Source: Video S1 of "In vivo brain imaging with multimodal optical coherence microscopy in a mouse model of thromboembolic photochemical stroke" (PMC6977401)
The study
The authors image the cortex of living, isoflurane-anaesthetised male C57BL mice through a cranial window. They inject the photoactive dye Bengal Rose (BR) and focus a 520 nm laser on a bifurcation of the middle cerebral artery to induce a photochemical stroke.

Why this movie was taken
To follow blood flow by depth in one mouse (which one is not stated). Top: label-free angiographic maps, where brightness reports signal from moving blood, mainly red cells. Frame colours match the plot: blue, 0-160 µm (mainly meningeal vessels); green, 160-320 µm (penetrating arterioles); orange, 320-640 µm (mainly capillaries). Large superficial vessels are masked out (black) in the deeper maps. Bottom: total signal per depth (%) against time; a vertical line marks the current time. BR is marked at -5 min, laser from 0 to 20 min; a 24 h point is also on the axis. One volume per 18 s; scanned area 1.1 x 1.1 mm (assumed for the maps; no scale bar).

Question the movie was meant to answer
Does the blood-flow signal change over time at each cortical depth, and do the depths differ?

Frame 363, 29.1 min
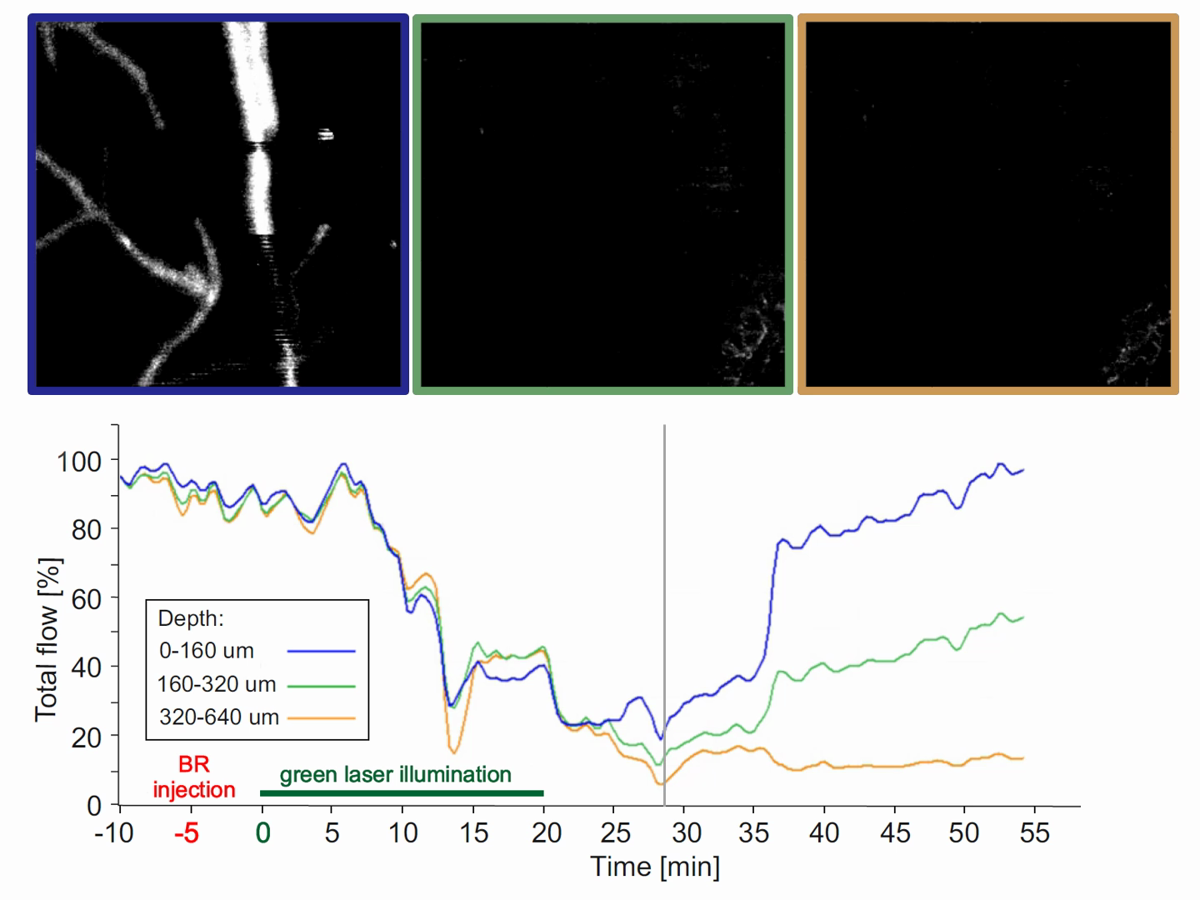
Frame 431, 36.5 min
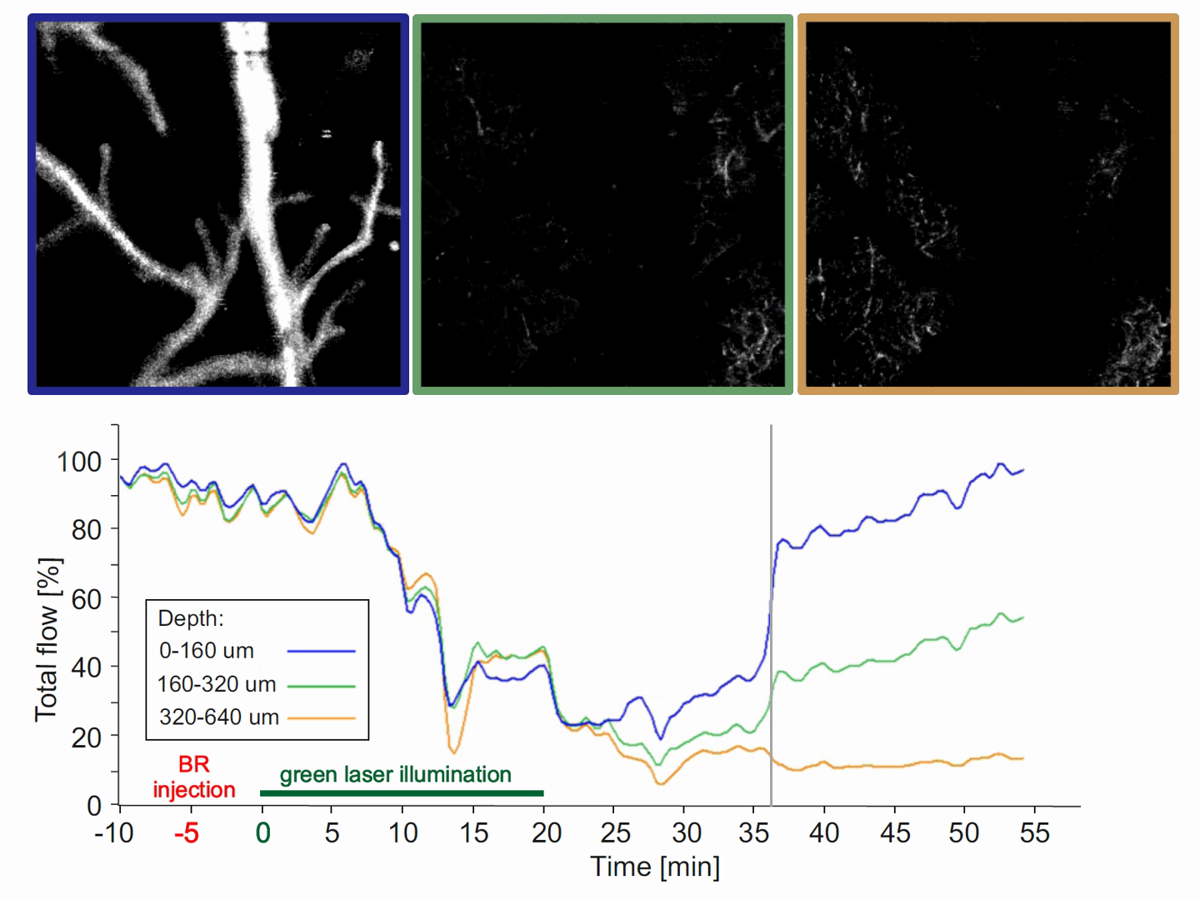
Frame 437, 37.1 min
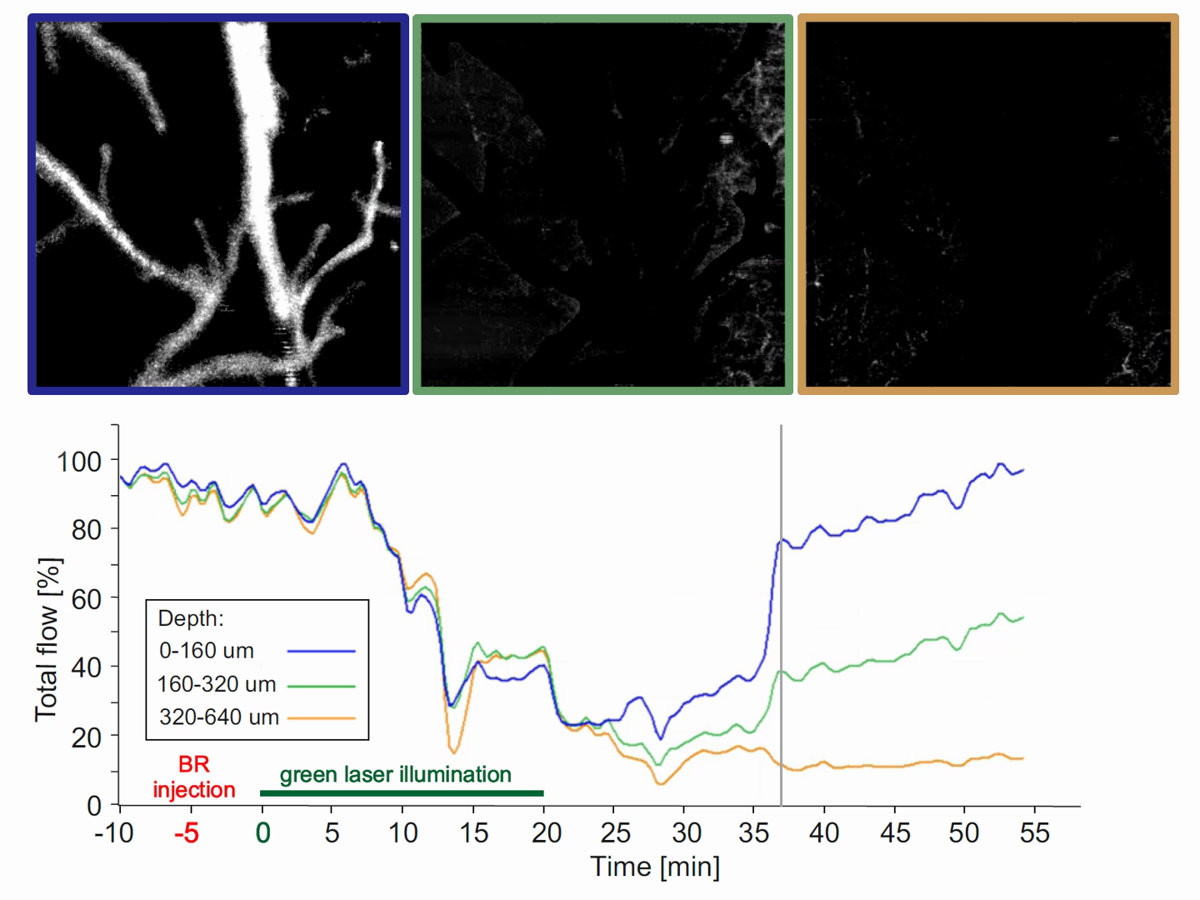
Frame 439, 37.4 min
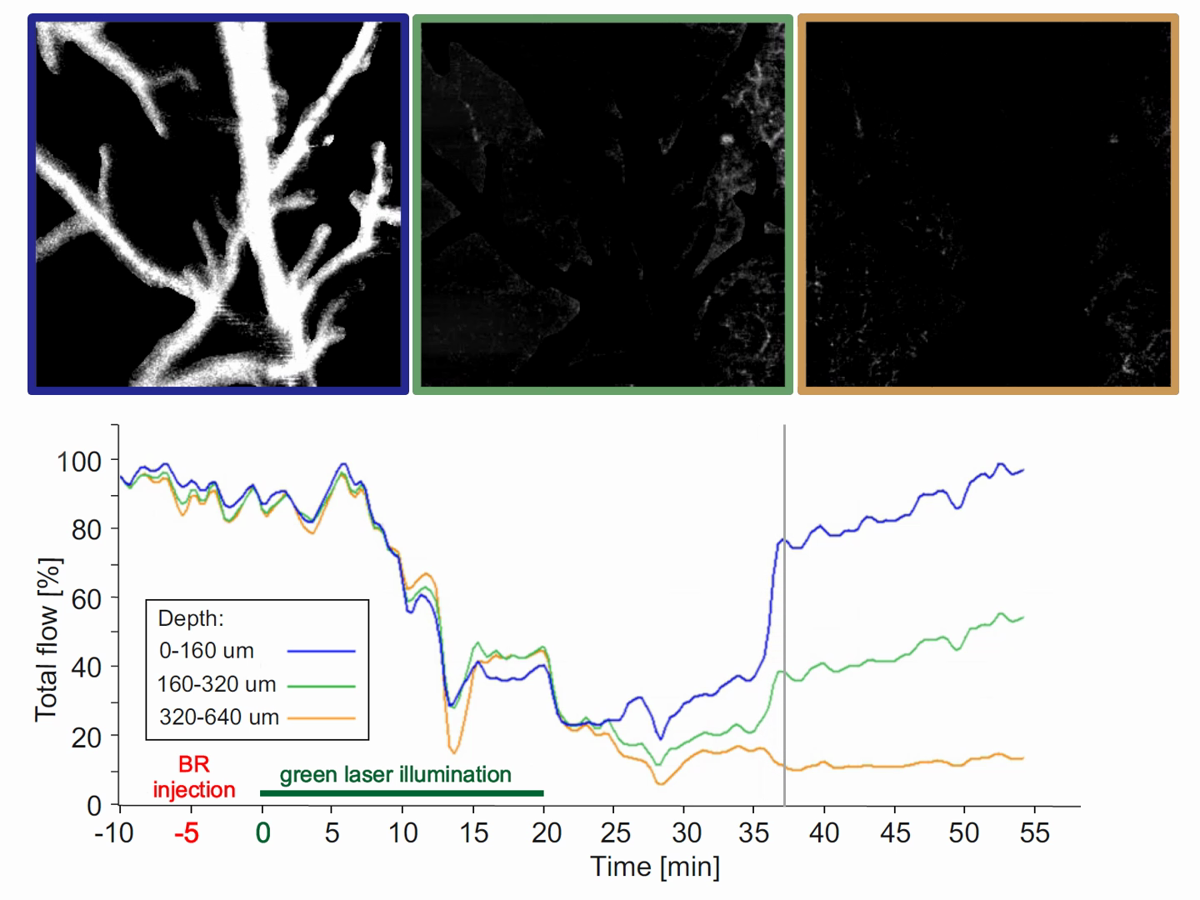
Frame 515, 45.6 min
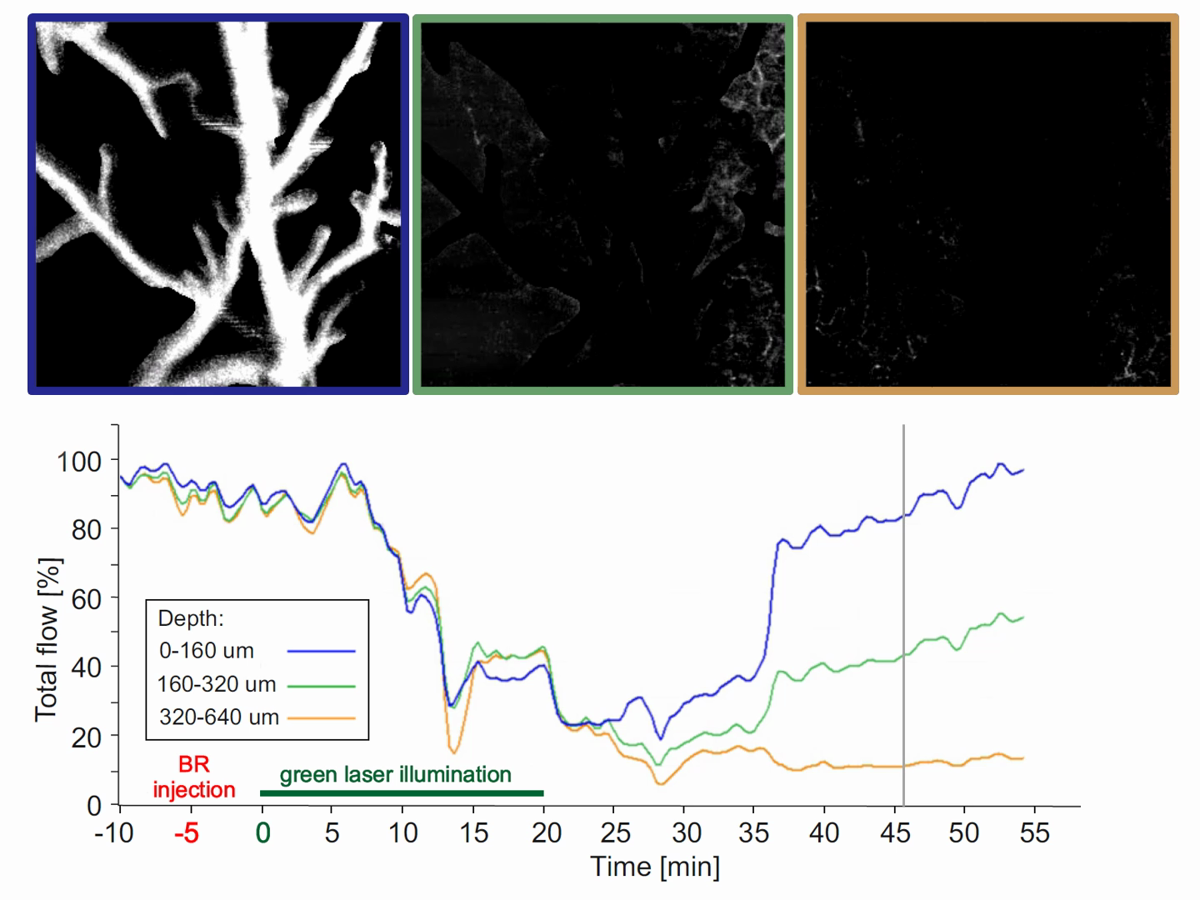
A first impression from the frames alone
The main depth split appears in a single step together with brain displacement. Frames: around 37 min nearly all meningeal vessels brighten and broaden, the upper-right branch returns along its length, the left branch shifts by about 20 µm (if the field is 1.1 mm), the intermediate layer gains signal at the mask edges, and deep capillaries vanish, including the previously resilient lower-right corner. The offset then persists. Some arterial reopening is likely, because the trunk was already refilling. Inference: a change in depth or focus may have shifted signal between the fixed depth bands, so part of the divergence may be geometric. A smaller split (about 37, 22 and 16%) existed before the step, which suggests divergence is not wholly artefactual. Sudden reperfusion swelling could itself cause the displacement.

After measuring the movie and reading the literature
Stroke flow "recovery" coincides with sudden brain shift
In one mouse, when blocked brain arteries reopened about 37 minutes after the clot-forming laser was switched on, the imaged tissue jumped sideways by about 15 micrometres within one scan interval, so the published layer-by-layer flow curves may mix real reopening with a change in what each fixed layer was sampling.

The test that would settle this, surface tracking in the structural volumes, cannot be run here. What follows is one event in one mouse.

About 37 minutes after the laser came on, a stroke-affected patch of cortex appears to recover at the surface while its deep capillaries fade. The paper plots this and attributes it to flushed clots, with small vessels staying shut. The first reader asked whether part of it is geometry.

The change happens between consecutive volumes in all three layers; an apparent one-volume lag of the surface panel also occurs at unrelated disturbances and is a movie offset. In that volume surface vessels jump about 5 pixels, near 15 um, in 4 of 4 regions, against 0 in a control interval. The deep pattern switches with it. Below the surface, left tissue moved 4-5 pixels left in 6 of 6 comparisons, lower-right tissue 2 right in 2 of 2. Tilt, deformation, or slanted vessels sampled at a new depth could explain that; lower-right tissue was already diverging earlier.

Reopening is real. A right branch began filling before the jump, the upper-right branch regained its baseline area, and the curves had begun to part at 35 minutes, 37/22/16%. About half of the final surface-deep gap arises in the step.

The curves need caution. Of the intermediate rise, 36% lies within 6 pixels of the fixed mask's edge and 36% is left interior tissue, mostly a raised floor without finer texture; true texture returned mainly near the reopened right branch. Pulsatile brightening near arteries is known (PMC3737090), but this floor does not match the movie's own motion volumes and part existed at baseline.

Several measurements resist the geometric reading. There is no consistent defocus, and same-band matching argues against a whole-band axial shift. Most importantly, deep signal collapsed in one volume at frame 231 without any jump, so sudden vascular shutdown is possible.

Did reperfusion cause the jump? Position followed perfusion beforehand (r = 0.91), but the relation predicts about 2 pixels, not 5, and the tissue ended 7 pixels beyond baseline at near-baseline surface signal. A mechanical disturbance remains credible.

The Methods integrate the same volume at each time, and the text read does not mention this movement. Slab confounds and real depth-dependent ischaemia are both known. The result is a caution about one published curve; the cause of the jump is untested.

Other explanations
1) Mechanical, stage or refocus event as the primary cause of the jump, coinciding with reopening (about 25%). For: one-volume, field-wide, ends 7 px beyond baseline. Against: reopening began before it; depths moved differently, though tilt could do that; no intervention reported in text read. Untested.
2) True sudden capillary shutdown (no-reflow or clot fragments) with innocent motion (about 20%). For: frame 231 shows a one-volume deep collapse with no jump; split of 37/22/16% before the step; low deep value at 24 h in Fig. 4b. Against: loss in 4 of 4 regions in the same volume as the jump, including the lower-right corner (ratio 0.28), which had resisted better; surviving patterns persist; Fig. 4a at 24 h shows left capillaries again, although rescaled.
3) Lost optical penetration from more moving blood or increased scattering (about 4%). PMC3737090 reports this 30-60 min after reperfusion, slower than one volume. Untested.
4) Pure depth-band shift or display splice without reflow (about 1%). Newly filled branches and a moved image speak against both; threshold effects may still exaggerate the deep loss.
Sub-question, whether reperfusion drove the jump: position tracks superficial signal before (r = 0.91) and after (0.86), but these are undetrended slow series. Against: at similar superficial signal, baseline is y -4 and late is +3, and the pre-step relation (about 4 px over about 50 grey levels) predicts about 2 px for the step, not 5. So coupling alone does not explain it.

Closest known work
NEAREST, PMC3737090 (opened at keyword passages): OCT of mouse stroke, with surface position and focus fixed for each session; tissue near arteries brightened in angiograms from pulsatile motion and this disappeared at low pressure; capillaries typically reappeared after filament withdrawal; penetration fell after reperfusion. Same: method, reperfusion and confounds. Differs, and left as new: a one-volume displacement coinciding with spontaneous reopening in an 18 s series, and its overlap with a published depth split.
PMC7152803 (opened at passages): photothrombosis, three depths with refocusing; deeper tissue more ischaemic, so real depth differences are known. No reopening event.
PMC8785979 (opened at passages): review of multiple-scattering tails placing superficial flow signal in deeper slabs; same class of confound, no stroke event.
PMC7011942 (listing only): tissue displacement in OCT angiography during electrode insertion; different cause.
PMC9800741 (listing only): no-reflow after recanalisation in mouse stroke.

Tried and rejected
Defocus from texture width: no consistent change (lower-right deep 2.67±0.17 to 2.55±0.45 px). Whole-band axial shift: same-band matches win in most regions; upper-left intermediate-to-deep reached 0.40, about equal to its same-band 0.38. Floor equals bulk-motion pattern of glitch volumes: r 0.10 and -0.15, rejected. Affine patch fit of surface vessels: no usable patches; replaced by ridge registration. Fig. 4a depth colour as axial gauge: viewed, not quantified. Apparent one-volume lead of deep layers: panel offset. Corrected on checking: the lower-right corner was called 'perfused throughout', but it also dimmed around frame 231 and was well below baseline before the step; and the position-perfusion correlation does not predict the step's size or overshoot.

